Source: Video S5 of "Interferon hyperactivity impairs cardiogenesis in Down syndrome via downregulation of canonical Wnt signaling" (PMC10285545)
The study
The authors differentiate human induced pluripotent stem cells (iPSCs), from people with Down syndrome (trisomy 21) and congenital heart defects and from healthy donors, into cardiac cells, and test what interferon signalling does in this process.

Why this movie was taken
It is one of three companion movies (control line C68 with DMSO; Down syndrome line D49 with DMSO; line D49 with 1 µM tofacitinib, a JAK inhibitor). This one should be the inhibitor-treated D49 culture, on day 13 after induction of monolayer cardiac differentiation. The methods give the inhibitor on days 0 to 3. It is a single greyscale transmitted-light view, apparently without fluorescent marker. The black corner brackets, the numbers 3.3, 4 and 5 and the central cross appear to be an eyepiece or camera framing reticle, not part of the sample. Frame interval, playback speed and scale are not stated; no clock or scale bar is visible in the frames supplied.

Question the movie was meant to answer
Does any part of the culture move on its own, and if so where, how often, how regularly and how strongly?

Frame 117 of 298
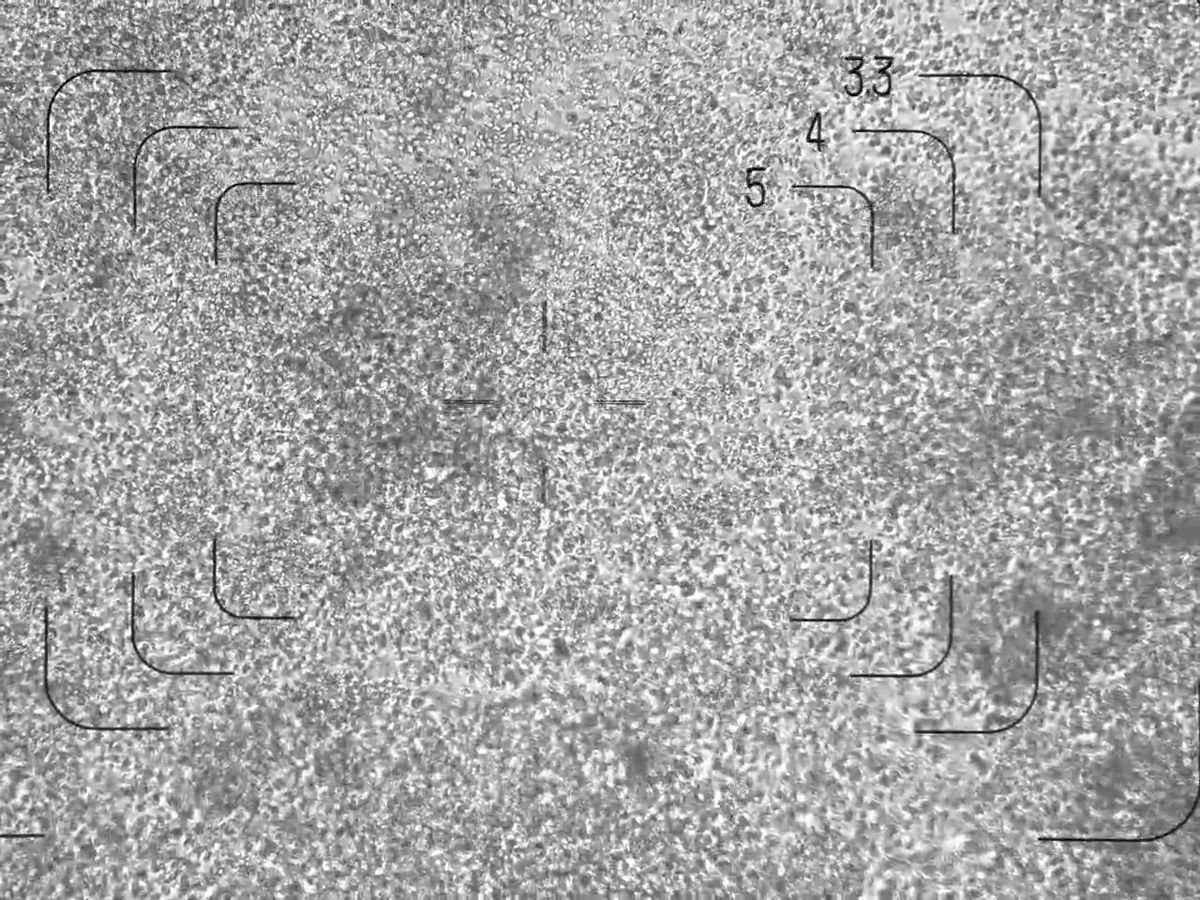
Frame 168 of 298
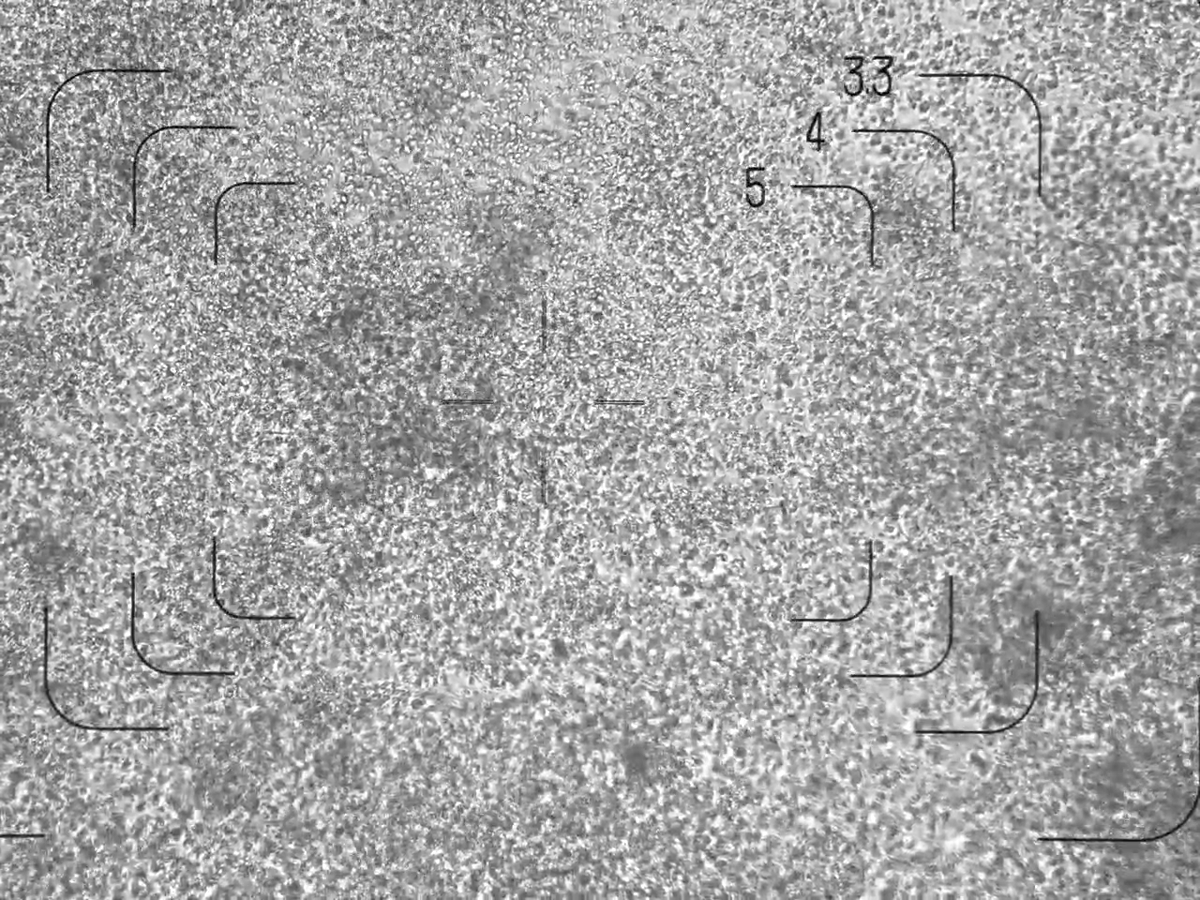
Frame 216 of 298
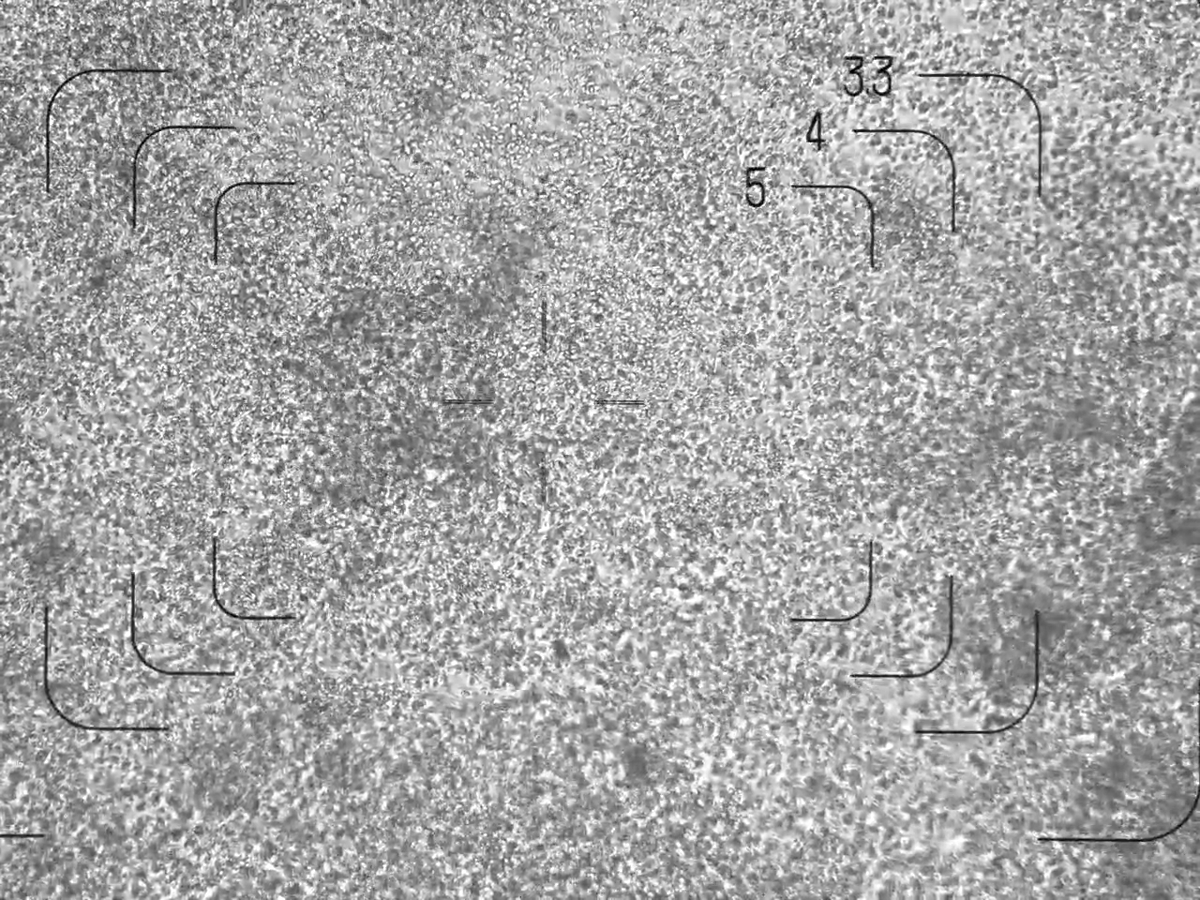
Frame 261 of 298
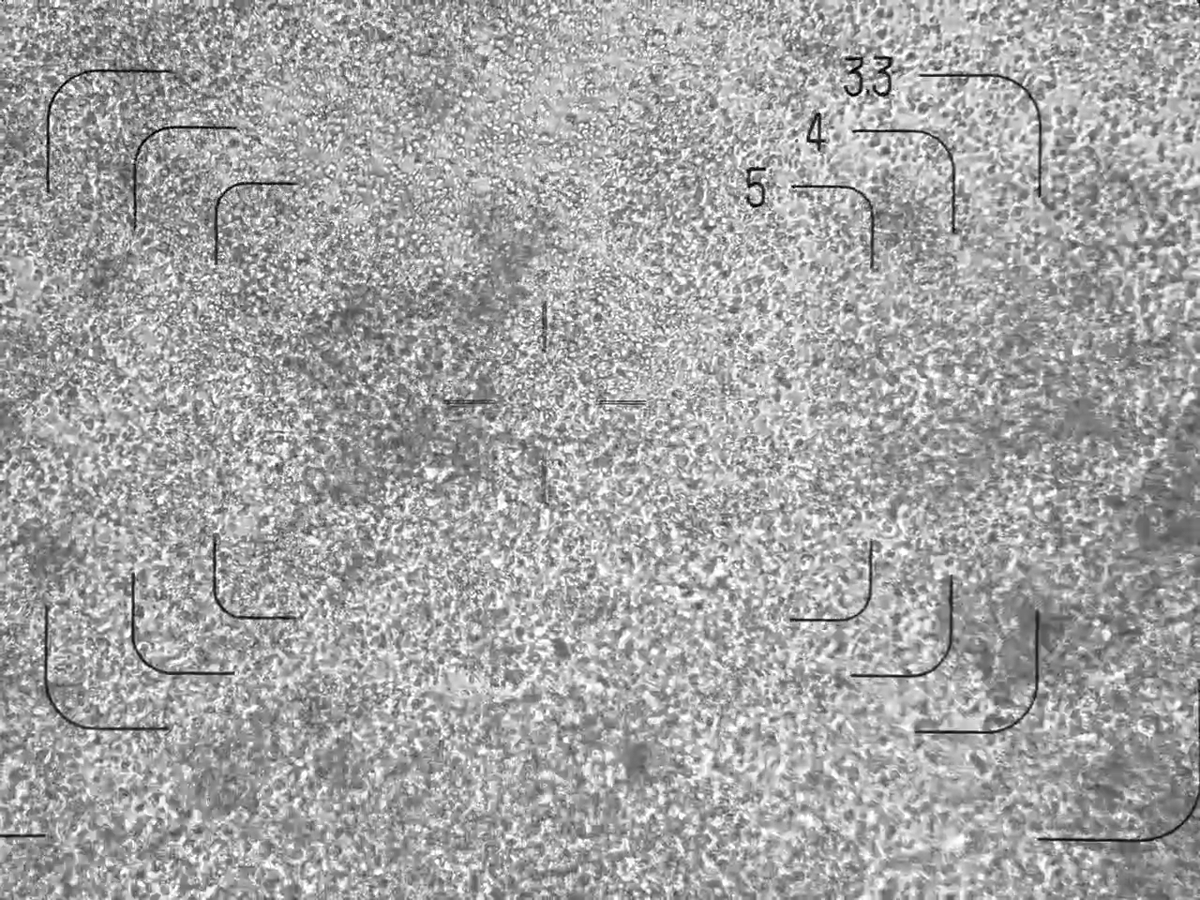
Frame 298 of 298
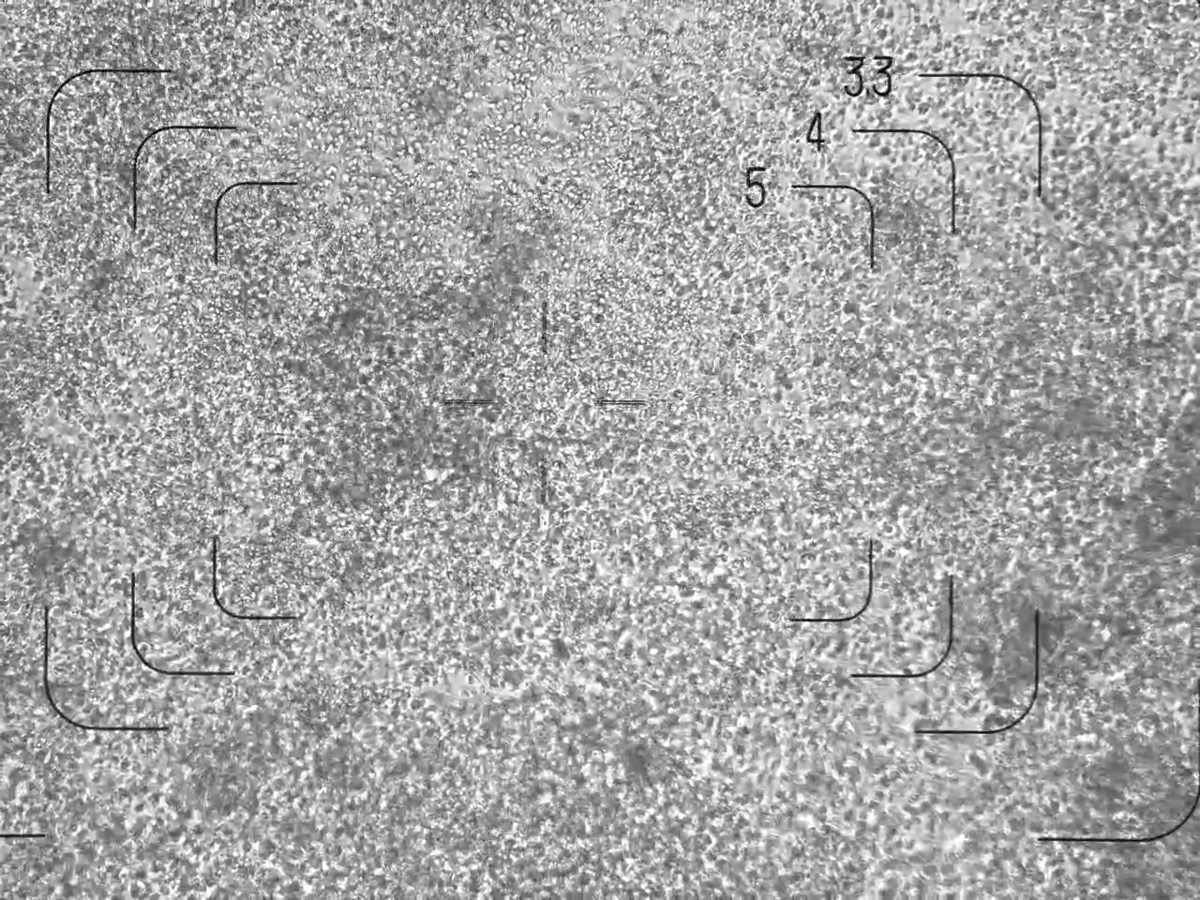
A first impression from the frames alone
The three-beat cycle returns on a different beat after the disturbance: a phase slip, not a return to the old phase. The notes say the order is restored but do not compare its phase. The earlier strong series (every 36 frames up to 185) predicts strong pulls before 221, 257 and 293. The recorded strong pulls come before 245 and 281, and 257 and 293 are only medium. From 185 to 245 is five main beats, which is not a multiple of three, so the cycle moved to another of its three possible phases while the main rhythm stayed unshifted. This argues that the cycle is held by a resettable memory in the lower patch (excitability, calcium load or a local oscillator) that remains slaved to the main beat. It also argues against a fixed external or video-coding period. The phase arithmetic follows from the recorded beat frames; the mechanism is inference, and there is only one slip.

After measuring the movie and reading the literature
Skipped beats shift after mistimed local beats
In one beating sheet of human stem-cell-derived heart cells, a strip that contracts on only every third beat of the main sheet resumed, after one irregular spell, on a different one of the three beats, and a simple recovery-time rule plus one mistimed beat in a neighbouring corner is enough to account for the new timing.

No voltage, calcium or pacing data exist for this movie, and the event occurs once. What follows about conduction is inferred from motion.

A large sheet contracts every 12 frames, while a strip along the lower margin contracts on one beat in three. After an irregular spell the strip returns on a different beat. Its pulls begin at 35.5, 71.5, 106.8, 142.8 and 178.6, then 206.3 and 222.6, then 239.7 and 274.8. In the 7 pulls outside the episode the strip scores 1.01-1.18, against 0.05 or less on other beats. The left of the main sheet keeps 12.0-frame intervals throughout. Stage shift, repeated frames and compression do not explain it. So the slip is real, although only two pulls define the new phase.

The proposed cause needs narrowing. The strip follows a bottom-right corner. The corner answers two of three main beats, with a longer delay on the second in 7 of 7 pairs, and drops the third in 5 of 6 groups. A strip pull follows 8 of 8 corner intervals of 13.3 frames or more and 0 of 7 intervals of 13.1 or less. One of the eight is borderline. Two such blocks in series make one in three.

In the episode the corner beats at 203.6 and 221.5 are off schedule. The second falls together with the main beat rather than after the usual delay. A recovery rule whose values come only from frames before 197, given that second beat, predicts the next four corner beats to within 0.2 frame; without it the rule keeps to the old phase. No separate memory in the strip is needed for the new phase.

Several results limit this. The rule does not explain 203.6, which alone would give the wrong later times. The 221.5 beat may be ectopic, an echo or a very slowly conducted beat. Order of motion within the corner does not decide, and bottom-first motion, which I first took as a wave running back, also occurs in ordinary beats. Untreated D49 beats at about 36 frames, so a slow pacemaker locked to the main beat remains a serious rival. Single-stimulus pacing would be the test.

None of five other movies shows such skipping. The source figures opened, including S3 and S6, show regular traces, pooled frequency and day of first beating only. Regional 2:1 block in paced human iPSC sheets is the nearest known result opened. This is a spontaneous example of a known kind; no link to trisomy 21 or the inhibitor was tested.

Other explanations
(a) The finding's own reading, a resettable memory or oscillator located in the strip and always slaved to the main beat (about 0.15). For: the net shift is close to a whole number of main beats. Against: every one of the 8 strip pulls with a measurable preceding corner interval follows a corner beat, and episode pulls are off the main beat. Recovery from the previous beat is a one-beat memory in the weak sense; data place it at the corner and route.
(b) Slow pacemaker in the corner or strip locked to the main beat (about 0.25; overlaps with ectopic origin of 221.5). For: untreated D49 (mmc5) beats at about 36 frames, close to 3 x 11.9; 203.6 and 221.5 are off schedule. Against: 7 of 7 pairs with lengthening delay, and the pre-episode rule predicts 4 of 4 later beats. Would need single-stimulus pacing to separate.
(c) Passive pulling by the main sheet (under 0.03): strip nearly still on two of three equal main beats.
(d) Codec, repeats or stage shift (under 0.02): checks.

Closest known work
Nearest opened: PMC6610482, regional conduction delay, intermittent block and 2:1 block in atrial-like human iPSC heart-cell sheets paced at 5-7 Hz through a narrow-to-wide isthmus. Same: regional, rate-dependent block. Left as new: it arises without pacing or designed geometry, shows 3:2 feeding 2:1, and one slip of the resulting 3:1 cycle.
PMC12900431 (opened): phase resetting and N:M locking, including 3:1, in stimulated human iPSC spheroids, models and patient ectopy. Same: locking and resetting. Differs: not regions of one spontaneously beating sheet.
Abstract openings only: PMC5644204 and PMC4452796 (arrhythmic or unstable heart-cell monolayers), PMC4722014 (multilevel block with Wenckebach grouping in a patient). That an extra beat resets Wenckebach grouping is background knowledge.

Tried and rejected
Video-coding period: the only clear quiet-corner jump is one refresh near frame 250. Repeated frames: none. Main-beat reset: an apparent drift of up to 1 frame against a fixed 11.935-frame template is explained by main intervals nearer 12.0; the right side did come 0.8 frame early once, at 208.7. Back-travelling wave: bottom-first order also occurs in ordinary beats, so not used. Need for both extra corner beats: rejected, 221.4 alone suffices. First rule test used parameters from the whole movie, drifted, and missed strip pull 206.3; redone with pre-197 parameters for the corner only, the strip stage was not re-predicted. First run on the other movies gave no output and was repeated.

